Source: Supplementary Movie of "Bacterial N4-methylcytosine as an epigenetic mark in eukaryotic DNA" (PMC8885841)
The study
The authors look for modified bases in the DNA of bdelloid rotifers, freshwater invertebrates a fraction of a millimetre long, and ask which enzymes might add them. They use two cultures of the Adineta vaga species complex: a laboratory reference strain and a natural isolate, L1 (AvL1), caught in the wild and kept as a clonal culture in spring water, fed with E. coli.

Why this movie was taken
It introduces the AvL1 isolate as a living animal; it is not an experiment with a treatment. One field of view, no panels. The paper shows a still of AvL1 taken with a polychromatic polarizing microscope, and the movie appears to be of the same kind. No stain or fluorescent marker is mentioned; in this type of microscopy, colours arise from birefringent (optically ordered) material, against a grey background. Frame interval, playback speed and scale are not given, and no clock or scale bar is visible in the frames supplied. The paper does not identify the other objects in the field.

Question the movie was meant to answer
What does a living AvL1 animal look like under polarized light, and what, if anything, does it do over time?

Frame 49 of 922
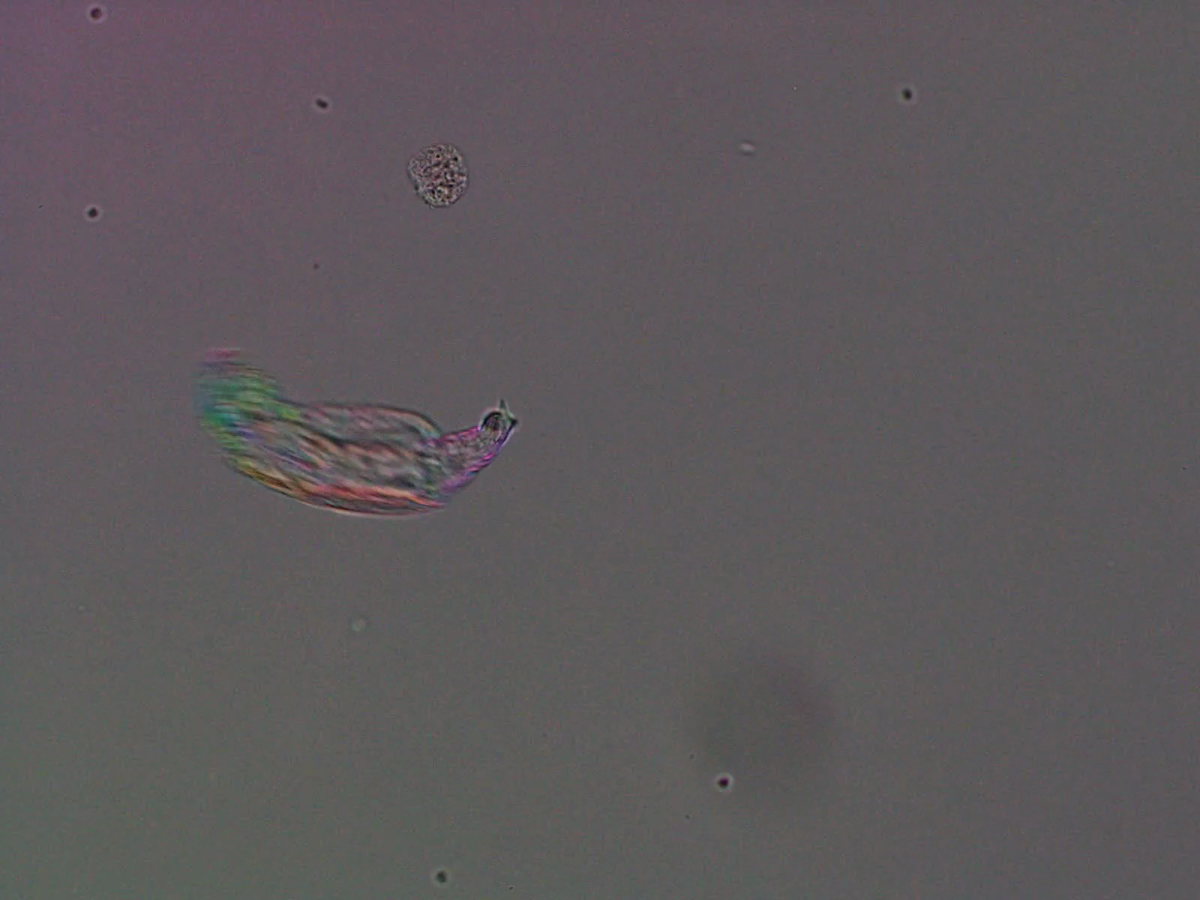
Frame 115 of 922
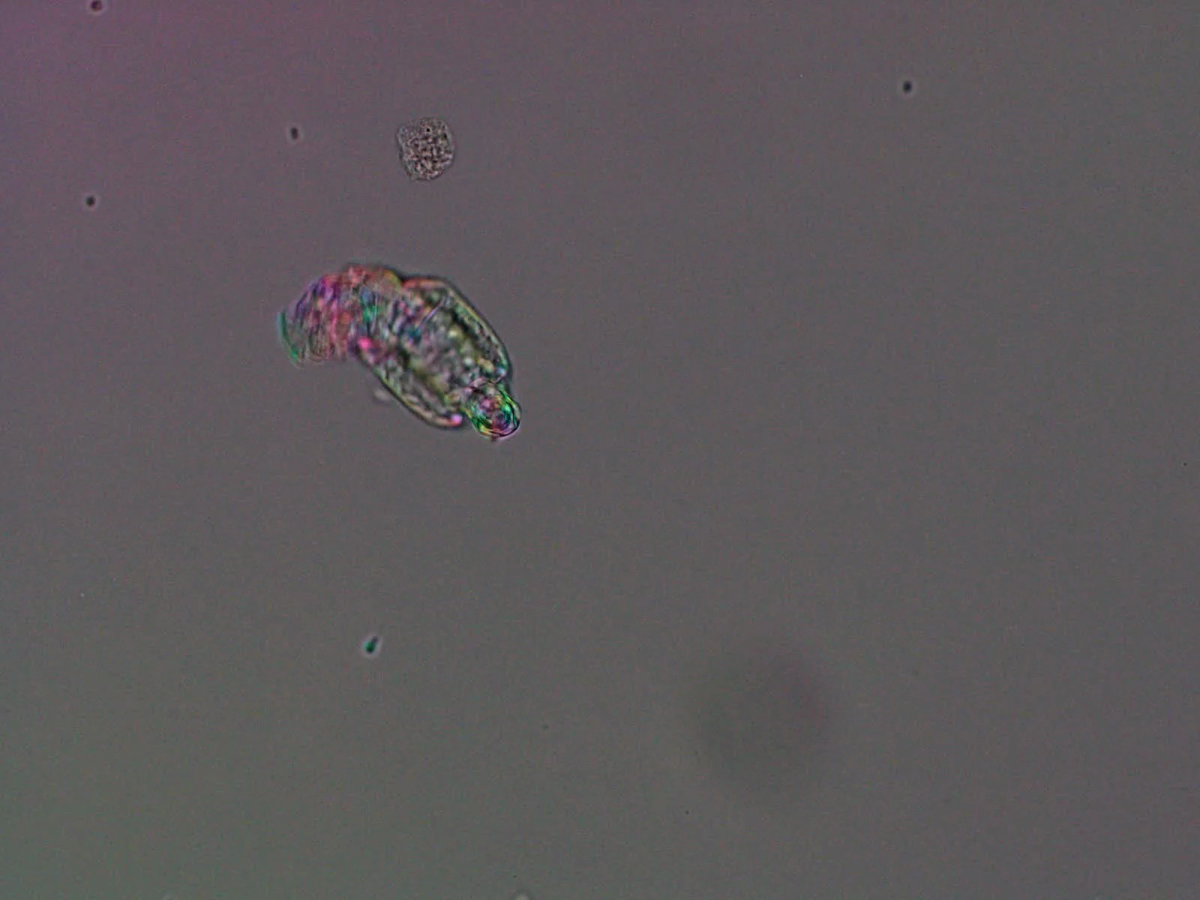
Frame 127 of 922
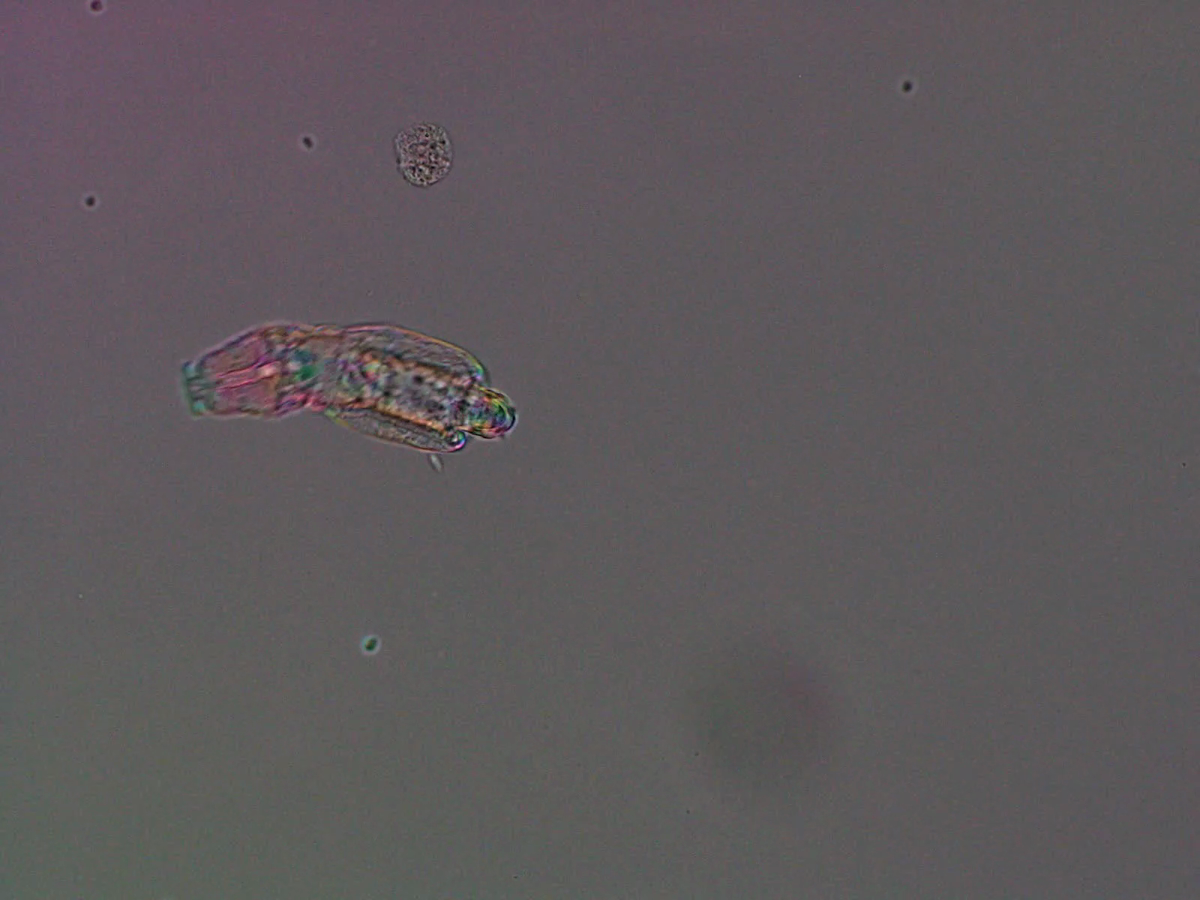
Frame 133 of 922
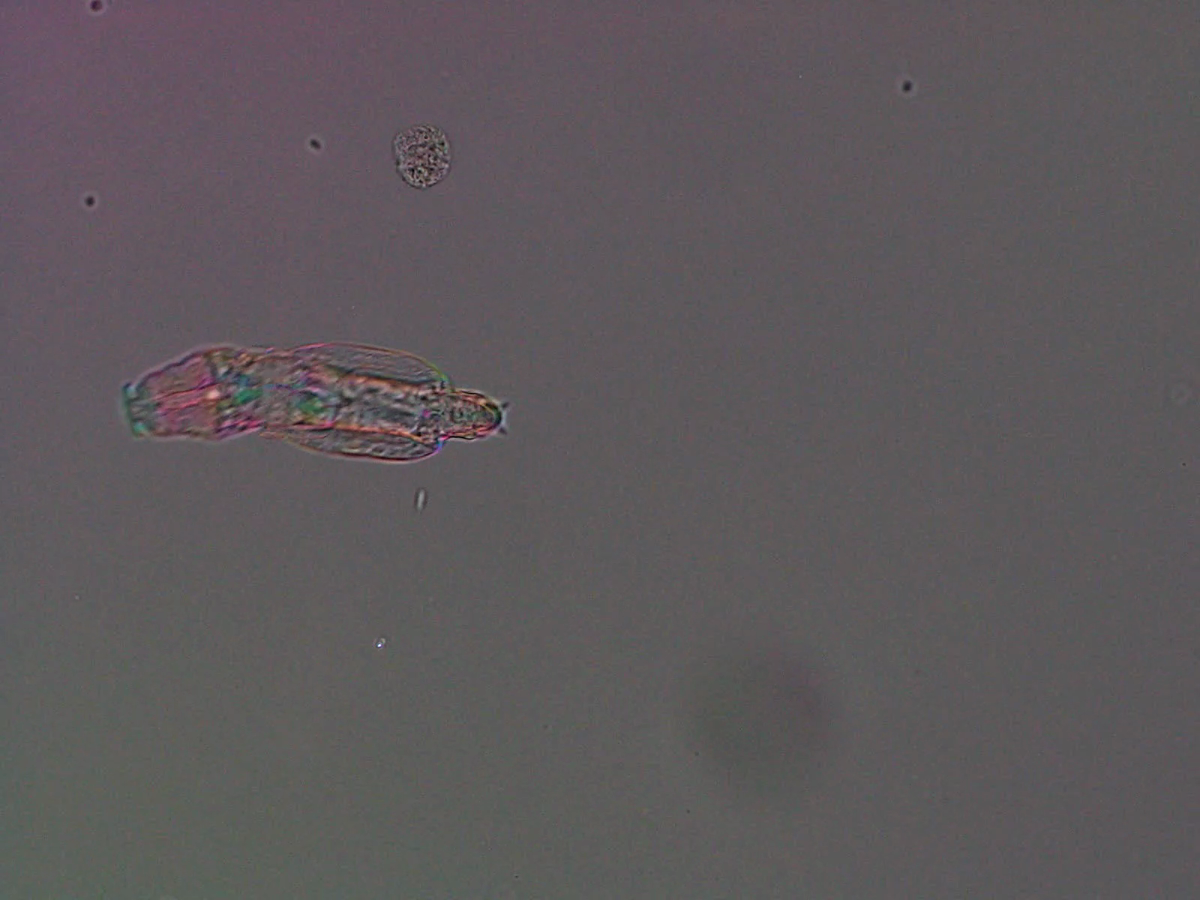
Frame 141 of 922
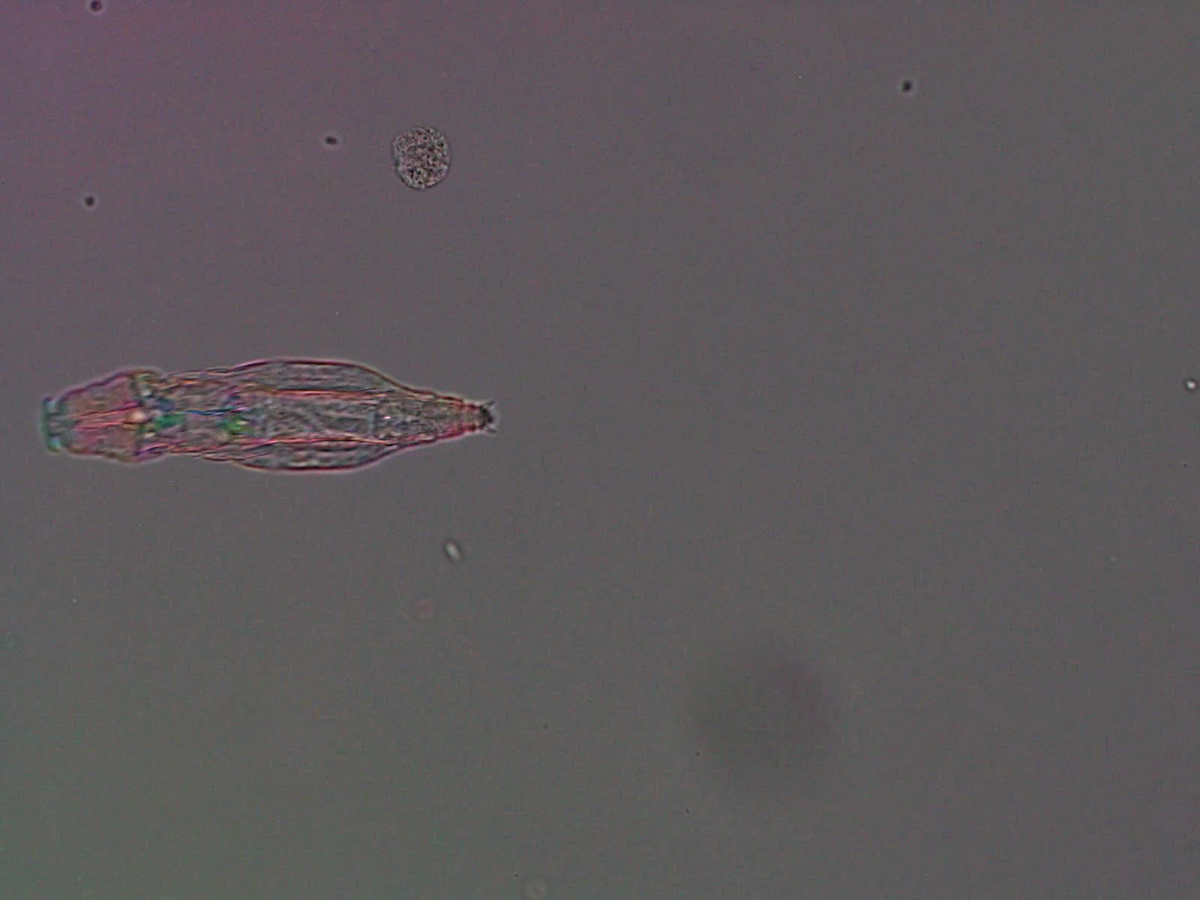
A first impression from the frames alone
The side of the recoil fold aims the next reach, and turns of one handedness come in runs. Seen: every fold I can check (frames 53, 115, 184, 245, 305, 368, 446, 499, 578, 656, 735, 814) points the head roughly along the next reach. Read by eye, the turn sense between successive reaches is one clockwise, three anticlockwise, four clockwise, three anticlockwise, then one clockwise. Inference: a slowly changing left-right bias in longitudinal muscle tone could persist over several cycles and then flip. Alternatively, the animal may always bend toward the same anatomical side and roll about its long axis between runs. Twelve turns are too few to exclude chance runs, and the ninth-to-tenth turn exceeds half a circle, so its sign depends on following the fold.

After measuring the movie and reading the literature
A tethered rotifer turns while folding, then reaches
In one microscopic animal holding on by its toes, all 12 snap-backs swung the head to the side where it next stretched out, but its left and right turns followed no pattern that coin flips could not give.

Two tests the claim needs could not be run, and one came out against it. There is no second animal, the dorsal and ventral faces could not be told apart, and the runs of one handedness do not depart from chance.

A rotifer held by its toes stretches, snaps back, folds to one side and stretches again in a new direction. The first reader said that the fold aims the next reach and that turns of one handedness come in runs.

The description is right for this animal. Thirteen reaches give twelve turns: one clockwise, three anticlockwise, four clockwise, three anticlockwise, one clockwise, as read by eye. The ninth is a real 226-degree swing. In 12 of 12 recoils the head tip first leaves the old heading on the side of the next reach, at every threshold tried. Other measures are less clean: 11 of 12 for the automatic head axis at 25 degrees, where the miss is a tracking failure, and 10 to 12 of 12 for the body centroid, because the trunk first swings the other way in two cycles. The lean before recoil does not foretell the side.

"Aims" says more than this shows. The head cannot jump, so agreement is mostly continuity (inference). What is not forced is that 0 of 12 folds were reversed. Direction is not always settled at the fold: in the ninth turn the head swung about 80 degrees further while extending. One partial shortening had no turn at all.

The runs do not stand. Five or fewer runs in twelve turns occur in 27% of coin-flip sequences, and a run of four or more in 55%. Seven of eleven successive pairs match, interval 0.31 to 0.89; a repeat rate of 0.8 would be missed four times in ten. Muscle bias and body roll are therefore both untested.

The source paper cites the movie only to introduce the isolate, and its legend calls the animal "feeding". No heading analysis was found in the parts searched. The behaviour is already described: in Adineta ricciae with the foot fixed, straight telescoping alternates with sideways bending and foot rotation, and some animals bend repeatedly to one side before switching (PMC11245788). Same-sided chains are established in larval zebrafish with far larger samples (PMC4841782).

What is left is a count of twelve in one AvL1 animal. Many anchored animals, each with dozens of cycles and the ventral face identified, would be needed to go further.

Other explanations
1. Slow left-right bias in motor drive. For: 7 of 11 repeats; larval zebrafish chain turns this way (PMC4841782). Against: as few runs arise by chance in 27% of sequences. Untested; about 20%.

2. Same anatomical side each time, with body roll between runs. For: several folds look side-on. Against: both spurs show about symmetrically in those extended reaches clear enough to score, and PMC11245788 found bends to both sides in animals with the ventral side on the slide. The needed test, dorsal against ventral face in each cycle, could not be run. About 10%.

3. Passive buckling picks the side and the reach follows. For: no lean before recoil; trunk counter-swing in 2 of 12. Against: in several cycles the head goes on swinging after shortening has ended, which looks active. About 15% for the choice of side.

4. Steering by an external cue such as the granular clump. Headings cover the whole circle, which makes one fixed cue unlikely; no cue was manipulated. About 5%.

5. Splice or tracking artefact. Head-tip signs hold at every threshold and frames run continuously through the folds. Under 2%.

These are not exclusive: 1 to 4 concern what picks the side, within ordinary feeding movement.

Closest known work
Nearest: PMC11245788 (opened; Mov Ecol 2024, Adineta ricciae, 31 individuals in the main analysis, 54 frames each at 50 ms). Same: toes fixed; straight telescoping alternates with side bending while the foot is retracted; foot rotation accompanies bending, clockwise, anticlockwise or mixed; in one example the centroid draws straight lines from one spot with bends near the origin; some animals bend repeatedly to one side before switching; individuals range from one-sided to 50:50. Left as new here: only the explicit count that the head tip goes to the side of the next reach (12 of 12) in AvL1, and a run test that came out negative. I saw neither in the passages read.

PMC4841782 (opened): larval zebrafish turns come in same-sided chains, shown against a random model; different animal, far more data.

PMC3156121 (opened): fly larvae sweep the head and the body then aligns with it; first sweeps can be rejected. Here 0 of 12 were.

PMC3897618 (opened): leech scanning about the rear sucker; no turn-sequence test in the passages read.

PMC4298197 (not opened): leftward turn bias in ants.

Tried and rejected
Fixed-seed geodesic midline: the seed lay outside the body in many frames; discarded. Nearest-point version: usable, but wrong in the tightest folds (cycles 5 and 10) and disturbed in cycle 7 by the granular clump. Its correlation of bend with next turn size (r = 0.61) is not used for that reason. Its 12 of 12 for sign fell to 11 of 12 with a pre-recoil reference, so the head tip is used instead. Pre-recoil lean as a predictor: none. Spur scoring to settle body roll: too blurred in the folds. Persistent handedness: not distinguishable from chance.

